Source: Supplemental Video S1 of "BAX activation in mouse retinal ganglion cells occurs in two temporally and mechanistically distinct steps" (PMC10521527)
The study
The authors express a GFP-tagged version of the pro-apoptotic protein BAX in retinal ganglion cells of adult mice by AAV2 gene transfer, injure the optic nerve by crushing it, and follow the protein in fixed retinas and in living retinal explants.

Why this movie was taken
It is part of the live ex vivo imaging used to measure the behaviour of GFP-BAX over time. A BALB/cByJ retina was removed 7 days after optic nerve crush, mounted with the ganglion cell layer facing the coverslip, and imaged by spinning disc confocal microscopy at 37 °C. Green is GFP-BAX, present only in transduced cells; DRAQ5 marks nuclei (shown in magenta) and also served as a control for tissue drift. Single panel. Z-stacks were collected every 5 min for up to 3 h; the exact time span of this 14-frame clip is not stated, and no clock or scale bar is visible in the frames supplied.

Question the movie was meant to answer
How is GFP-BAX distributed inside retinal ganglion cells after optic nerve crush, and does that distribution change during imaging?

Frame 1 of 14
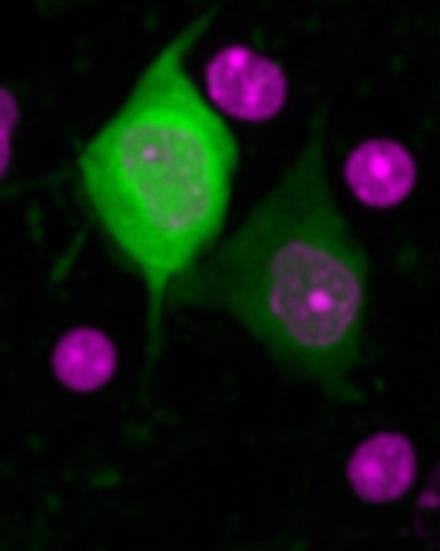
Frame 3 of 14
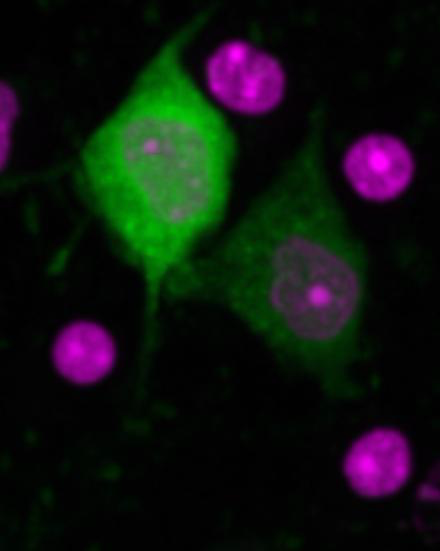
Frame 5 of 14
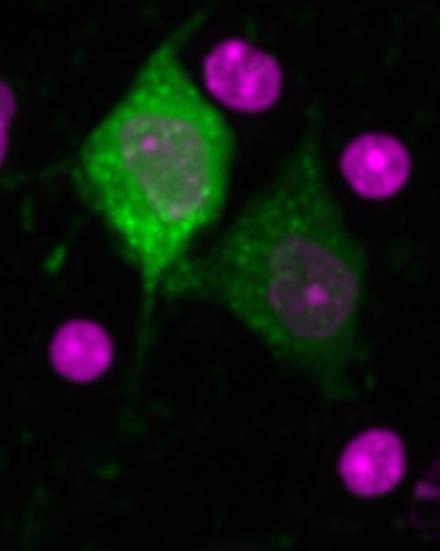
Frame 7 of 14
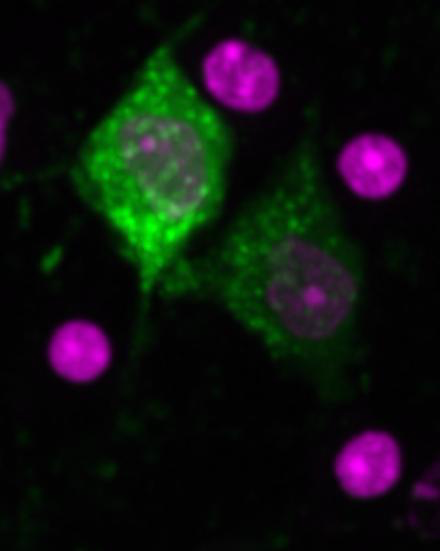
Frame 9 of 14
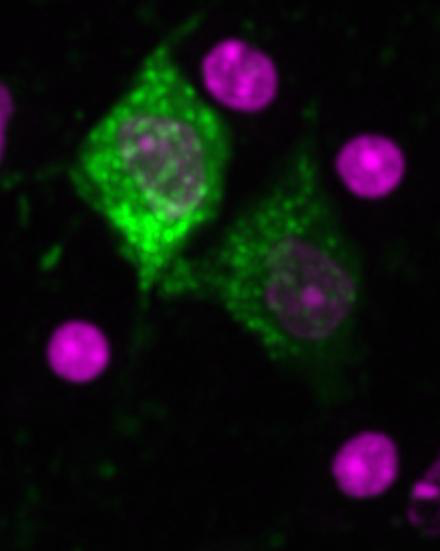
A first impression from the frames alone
Two neighbouring neurons start clustering BAX almost together, at the start of recording. Seen: both cells are smooth in frame 1, the fainter is granular by frame 3 and both are punctate by frame 5, despite very different GFP-BAX levels and a week-old crush. Known: apoptotic commitment usually varies widely in time between cells, so close synchrony of independent events would be surprising. Inference: a shared late trigger such as explanting, illumination or warming acts on crush-primed cells, or the two cells communicate. Choice of clip or chance could also explain it.

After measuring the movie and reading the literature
Two neighbouring neurons begin clustering BAX nearly together
In one pair of touching injured retinal neurons the death protein BAX starts to cluster within about one frame of each other, which is unremarkable because start times in this experiment already bunch after the retina is removed; whether removal or imaging causes that bunching is untested.

What cannot be tested comes first: nothing supplied varies explant delay, light or distance between cells, so the cause of the timing is open. What is seen is one pair in one movie.

Two abutting retinal ganglion cells, one about three times brighter, begin equally smooth and become punctate. The dim cell departs at frame 2, the bright one at frame 4. Across 15 analysis settings the bright cell lags by about one frame at 10% rise but leads by about 0.6 frame at half-rise. Fits to 63 spots put both median onsets at frame 3.4, with about one frame of uncertainty, and the bright cell's half-time 1.3 frames earlier. They start nearly together but do not keep step. Early spots persist and untransduced nuclei hold their sharpness closely; the measure recovers the visible onset in S2. Eight of 63 fitted onsets precede the clip.

The pair is not surprising. Onsets in crushed explants are 99 ± 24 min after euthanasia in 22 cells. Two independent cells would fall within 10 min 23% of the time. In Fig. 3A a faint neighbour stays smooth beside a converting cell, so pairs seen number one for and one against. One result leans the other way: spots nearer the partner tended to be earlier (A half-time rho 0.36; B onset rho 0.39), though two of four tests were above 0.05 and none survives correction. Signalling stays possible, about 8%.

Why do onsets bunch after removal, a week after crush? The authors credit crush and not preparation, because uncrushed explants convert about 1% against about 16.5%. That excludes handling alone, not handling acting on primed cells. Favouring the latter, conversion in three hours exceeds the 8.7% standing fraction in fixed day-7 retinas, though puncta are said to last up to five days. Against it, the recording window and track selection narrow the spread; a 45-150 min window makes it only marginally unusual, P 0.03; the staurosporine comparison shares that window; and data come from 27 analysed cells of 33, in 7 retinas. I put the second-hit idea at about 42-45%, as inference only.

The nearest precedent opened is detachment of epithelial cells, which moves Bax to mitochondria within 15 min, reversibly. The source already plots the onset spread but, in what I read, compares no neighbours. What remains new is one described pair and an untested question about explanting.

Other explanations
1. Pair-specific signalling, about 8%. For: cells abut, and spots nearer the other cell tend to be earlier: A half-time rho 0.36, P 0.034 and onset rho 0.30, P 0.085; B onset rho 0.39, P 0.039 and half-time rho 0.17, P 0.40. This goes against my reading, but these are four uncorrected tests (none passes a 0.0125 threshold), loci are clustered, and distance is confounded with position in the cell. Against: coincidence is likely, Fig. 3A neighbour stays smooth.
2. Crush alone sets onset, with windowing and selection creating the apparent bunching, about 45% for the population question. For: about 1% conversion in controls and the authors' conclusion. Against: the flux mismatch.
3. Light as the trigger: inseparable from explanting here. Against it as sole cause: imaged uncrushed explants rarely convert.
4. Imaging artefact, under 5%.
5. Expression sets onset: not supported in this pair (2 cells); the dimmer cell starts no later, but the brighter finishes sooner.

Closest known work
Nearest opened: PMC10521527 (source). Same experiment and the onset spread; differs in attributing onset to crush alone and not comparing cells by position.
PMC3594749 (passages opened): detaching mammary epithelial cells accumulates Bax on mitochondria within 15 min, reversibly and before permeabilisation. Same: an acute handling or adhesion-loss trigger; differs: culture, no prior injury, no neighbour timing. The source's own FAK inhibitor result (Fig. 6A) gives only about 3% punctate cells in uncrushed retina at 1 day.
PMC10246290 (preprint, passages opened): same preparation statement.
Abstract openings only: PMC5785974 (time-to-death variation in HeLa), PMC3584123 (gap-junction bystander test in cones), PMC12449816 (Cx36 and RGC death), PMC4988502 (adult explants have a lengthy window without RGC death).
Left as new: only the description of one near-synchronous pair and the unresolved crush-by-explant question.

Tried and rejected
Focus, drift, repeats, saturation and scaling as cause: rejected. Filter/mask dependence: onset lag stable within about a frame over 15 settings. Full-course synchrony: rejected, half-times differ. S2 as a pair replicate: one cell only. Dating from Fig. 3A: different field. Spot counts as onset: unreliable, 12 in dim B at frame 1. Spread from the contact side: weak, uncorrected hints only. Searches returned no neighbour BAX timing in RGCs; they match titles and abstracts of open papers only.

